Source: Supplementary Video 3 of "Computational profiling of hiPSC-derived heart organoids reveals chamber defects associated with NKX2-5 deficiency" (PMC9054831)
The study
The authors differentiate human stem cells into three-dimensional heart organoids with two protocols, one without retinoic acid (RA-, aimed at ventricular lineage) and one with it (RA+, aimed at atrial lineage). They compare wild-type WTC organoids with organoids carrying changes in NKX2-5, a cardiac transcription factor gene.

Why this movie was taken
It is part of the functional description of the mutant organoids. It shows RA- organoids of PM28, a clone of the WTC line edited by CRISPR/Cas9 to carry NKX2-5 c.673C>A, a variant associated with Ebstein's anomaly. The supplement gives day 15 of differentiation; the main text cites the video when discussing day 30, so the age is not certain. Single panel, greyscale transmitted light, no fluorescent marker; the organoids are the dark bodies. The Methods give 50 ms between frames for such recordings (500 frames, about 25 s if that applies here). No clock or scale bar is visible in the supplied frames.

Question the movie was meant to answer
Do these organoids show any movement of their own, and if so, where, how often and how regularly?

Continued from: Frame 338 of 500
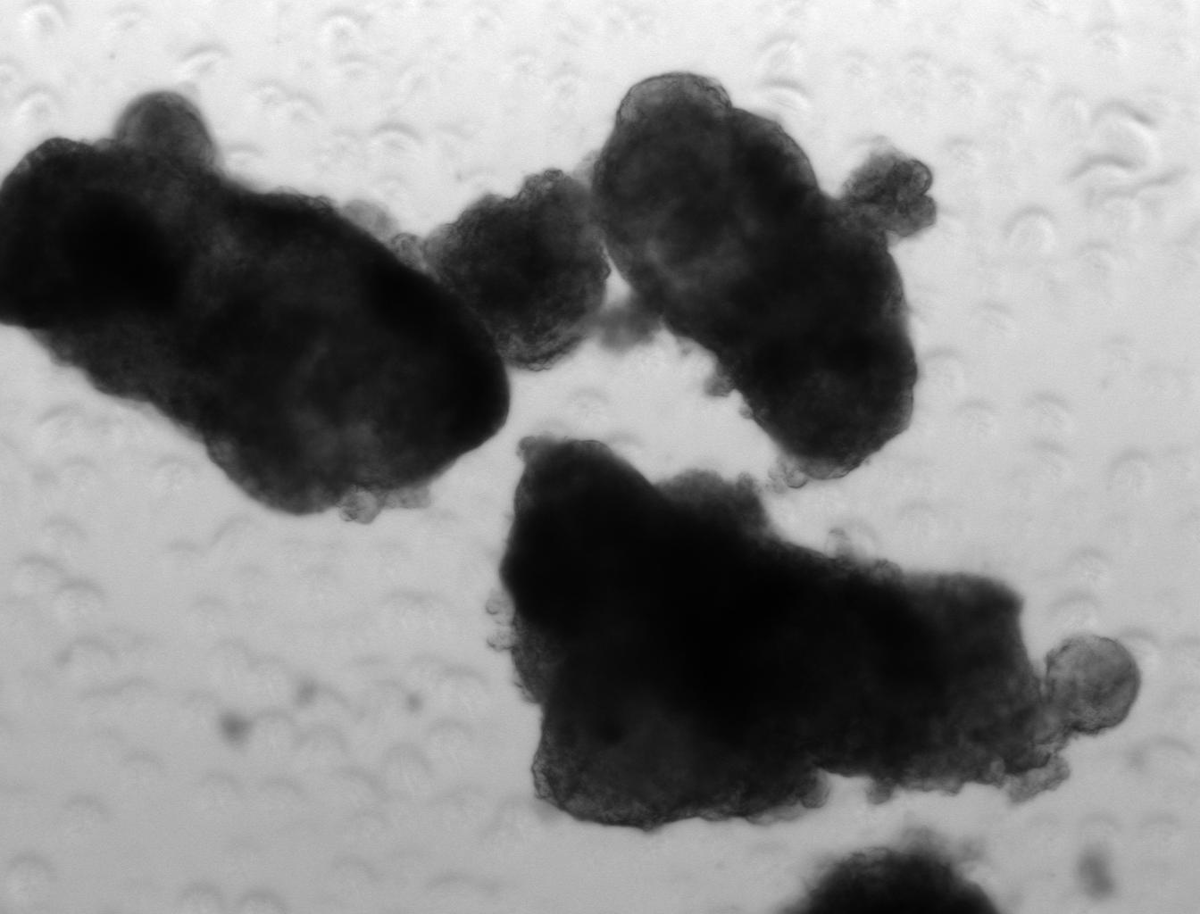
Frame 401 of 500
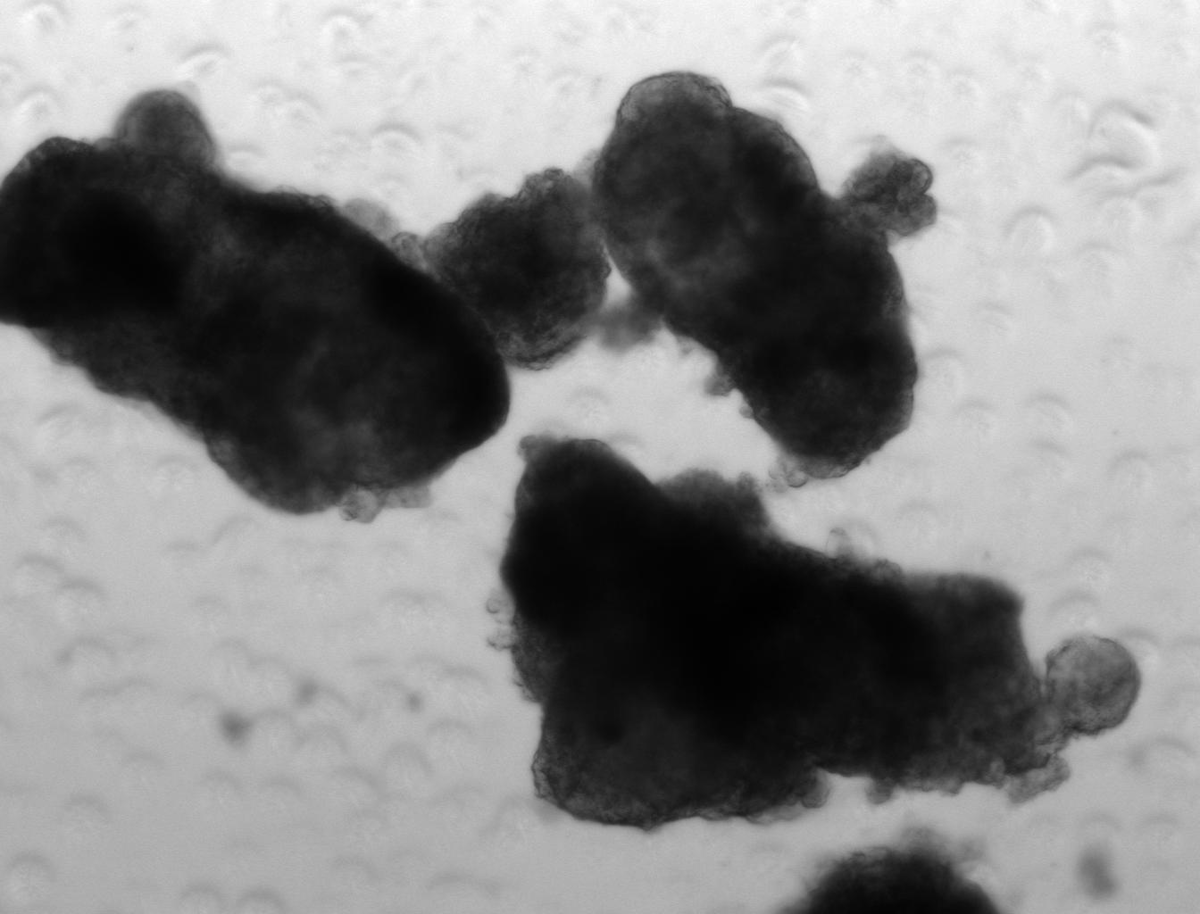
The lower organoid produces its sixth beat in this interval, about 3.2 s at 50 ms per frame. It follows the same pattern: the pointed end stirs between frames 364 and 369, the upper lobe is most drawn in near frame 370, and the vesicle end is fully pulled near frame 375, about 3.4 s after the fifth beat. The wall and vesicle have recovered well before frame 401, which is why the vesicle shows no dip there. The intervals between beats have stayed within about half a second of each other, a fairly regular rhythm.

The organoid partly in view twitches again near frame 389, 6.8 s after its previous one, almost exactly repeating its earlier interval. It keeps a steady rhythm of its own, unrelated to the lower organoid's. Close to frame 401 the left organoid may be starting another outward rock, about when its own interval of roughly 6 s would bring one.

Different rates in neighbouring bodies fit separate pacemakers that are not electrically joined. About one beat every 3.7 s falls within the firing rates of 0.2 to 1.3 per second reported for human embryonic stem cell embryoid bodies (PMC3197640).

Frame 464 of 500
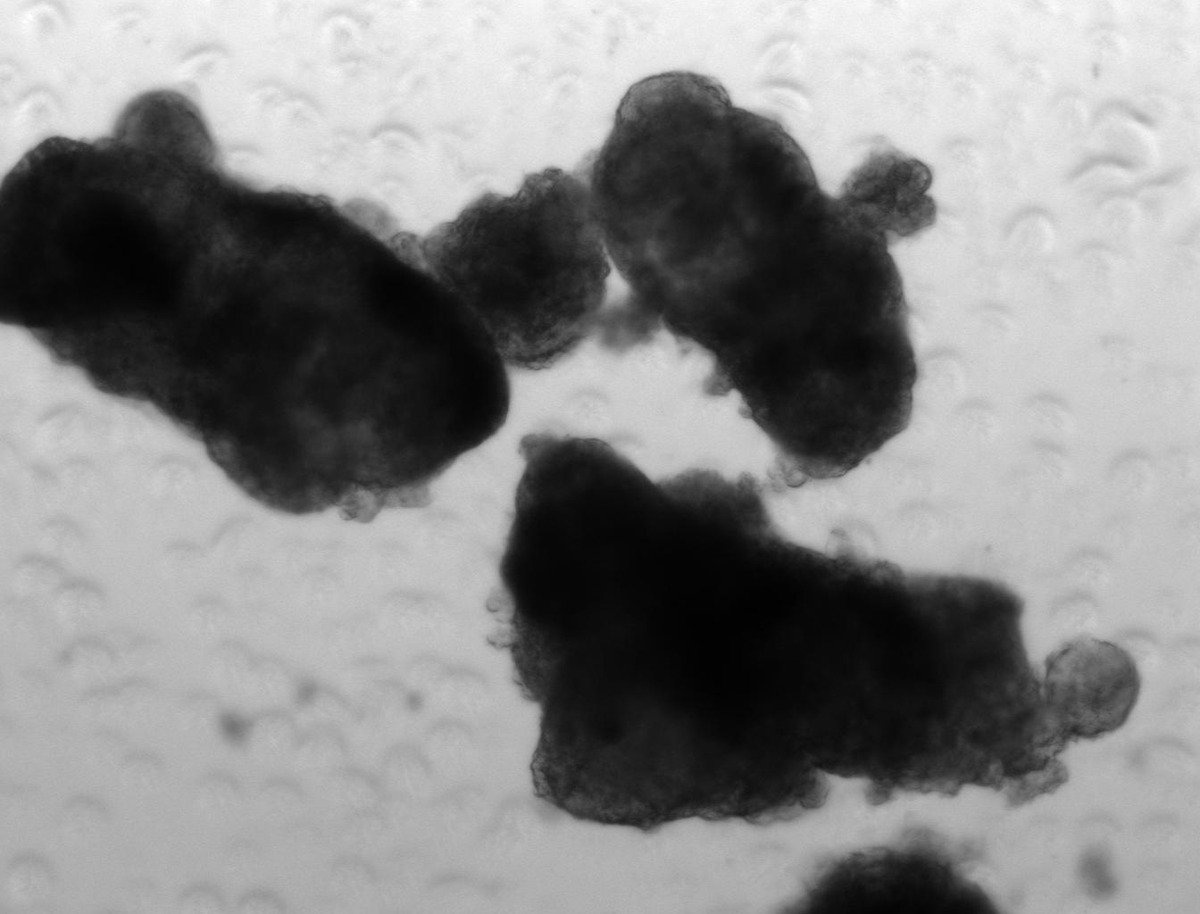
The PM28 organoids beat repeatedly in this interval, about 3.2 s at 50 ms per frame. The left organoid's outward rock peaks near frame 407 and recovers, 6.6 s after its previous one. The lower organoid then makes its seventh beat, and this one is drawn out. Its vesicle end starts to sink a little near frame 432, the upper lobe is most drawn in near frame 447, and the main pull at the vesicle end comes near frames 454 to 458. Two steps at one end suggest that part of that wall was moved or excited early, though the cause is not visible.

The right organoid also swings once more, near frame 460, 8.2 s after its second swing. At frame 464 the lower organoid's vesicle is on its way back up, so its low position there is the tail of a contraction and not a slow tilt.

A loose speck drifts through the medium beyond the right organoid. It moves steadily one way and does not swing in and out with the tissue, so fluid flow may account for slow drift but not for the beats.

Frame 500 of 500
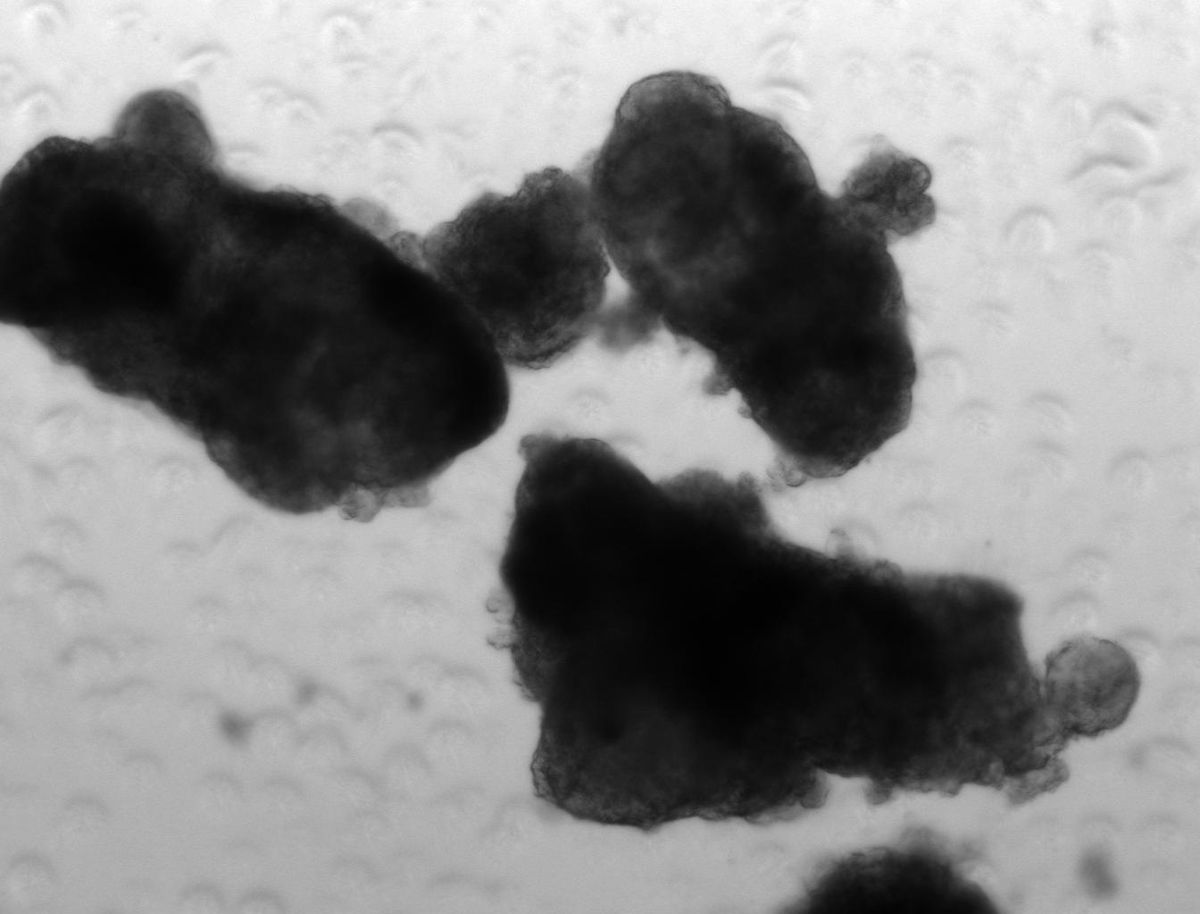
The lower organoid relaxes from its seventh beat and the recording ends in a pause, over about 1.8 s at 50 ms per frame. The wall and vesicle finish returning by about frame 475, the right organoid has come back from its swing, and no organoid begins a new beat before frame 500. At the intervals kept so far, none of the regularly beating bodies was due again yet, so this quiet is the resting part of the cycle. The loose speck keeps moving steadily through the medium while the tissue stays put.

Over about 25 s the lower organoid beats seven times, one beat every 3.7 s on average (about 16 per minute, intervals about 3.4 to 4 s). The left organoid rocks four times, about every 6.3 s, and the organoid partly in view twitches three times, about 6.8 s apart. The right organoid swings three times at unequal intervals. Cardiomyocytes in this PM28 tissue can therefore pace themselves, pass excitation on and shorten, although the movements are small. Whether slow rate or weak movement comes from the variant cannot be judged without matched wild-type organoids.

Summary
The PM28 organoids beat. In the lower organoid, cardiomyocytes fire spontaneously, excite coupled neighbours and shorten, then relax as calcium is cleared, giving a pull and return of about half a second. Assuming 50 ms per frame, it beats seven times in 25 s, with its vesicle end peaking near frames 10, 91, 160, 237, 308, 375 and 457. Each beat appears first near the pointed end, where the lobe on the upper margin is drawn in, and reaches the vesicle end a quarter to half a second later. There the wall pulls inward and tugs the vesicle by about 3 to 5% of its own diameter.

The left organoid makes smaller rocking movements near frames 29, 155, 275 and 407. The organoid only partly in view twitches near frames 119, 253 and 389, and the right organoid swings near frames 98, 295 and 460. Beneath these events the upper bodies also drift slowly one way over a still floor, probably passively.

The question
Yes, the organoids move by themselves. The strongest site is the lower organoid, especially the vesicle end, with a probable pacemaking site toward the pointed end. It beats every 3.7 s on average, about 16 per minute, and fairly regularly (intervals about 3.4 to 4.1 s). The left organoid beats about every 6.3 s and the partly visible one about every 6.8 s, both fairly evenly. The right organoid's three swings are 9.9 and 8.2 s apart. The left and right movements are close to the limit of what can be seen and are mostly tilts of whole bodies, so I am less sure that each is powered from within. All times depend on the 50 ms frame interval. In companion recordings the PM28 RA+ tissue beats about every 16 frames and the RA- exon-deletion tissue (Del33) about every 48, against 74 here. That would make this tissue slow if all were filmed at one rate, which is not confirmed. The movie cannot assign this to the variant without matched wild-type organoids, and it reports movement, not voltage or calcium.

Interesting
First, translucent vesicles bulge from the left and lower organoids. The lower one is swung by the wall beside it and hardly changes size, so it is probably a fluid-filled cyst lined by non-muscle cells. I am fairly sure that it is passive, but unsure of its identity. Sections stained for cardiac troponin T, epithelial and endothelial markers, compared with wild-type WTC, would test this.

Second, the bridging body may join the two upper organoids mechanically but not electrically. The right organoid is nudged when the left one rocks, notably near frame 275, yet its own swings come at other times. Poor coupling across the contacts would explain this, as would shared movement of the medium. Connexin 43 staining and calcium imaging of both bodies at once would separate these explanations.

Third, the lag between the two ends of the lower organoid suggests slow or roundabout spread of excitation, and the seventh beat arrives at the vesicle end in two steps. Non-muscle tissue or few gap junctions between muscle patches could cause this, but so could slack tissue being pulled taut. Voltage imaging would show whether the electrical signal itself is delayed. The ragged margins and attached clumps could be outgrowing, poorly adherent or dying cells, which live/dead dyes and cleaved caspase-3 staining could sort out.

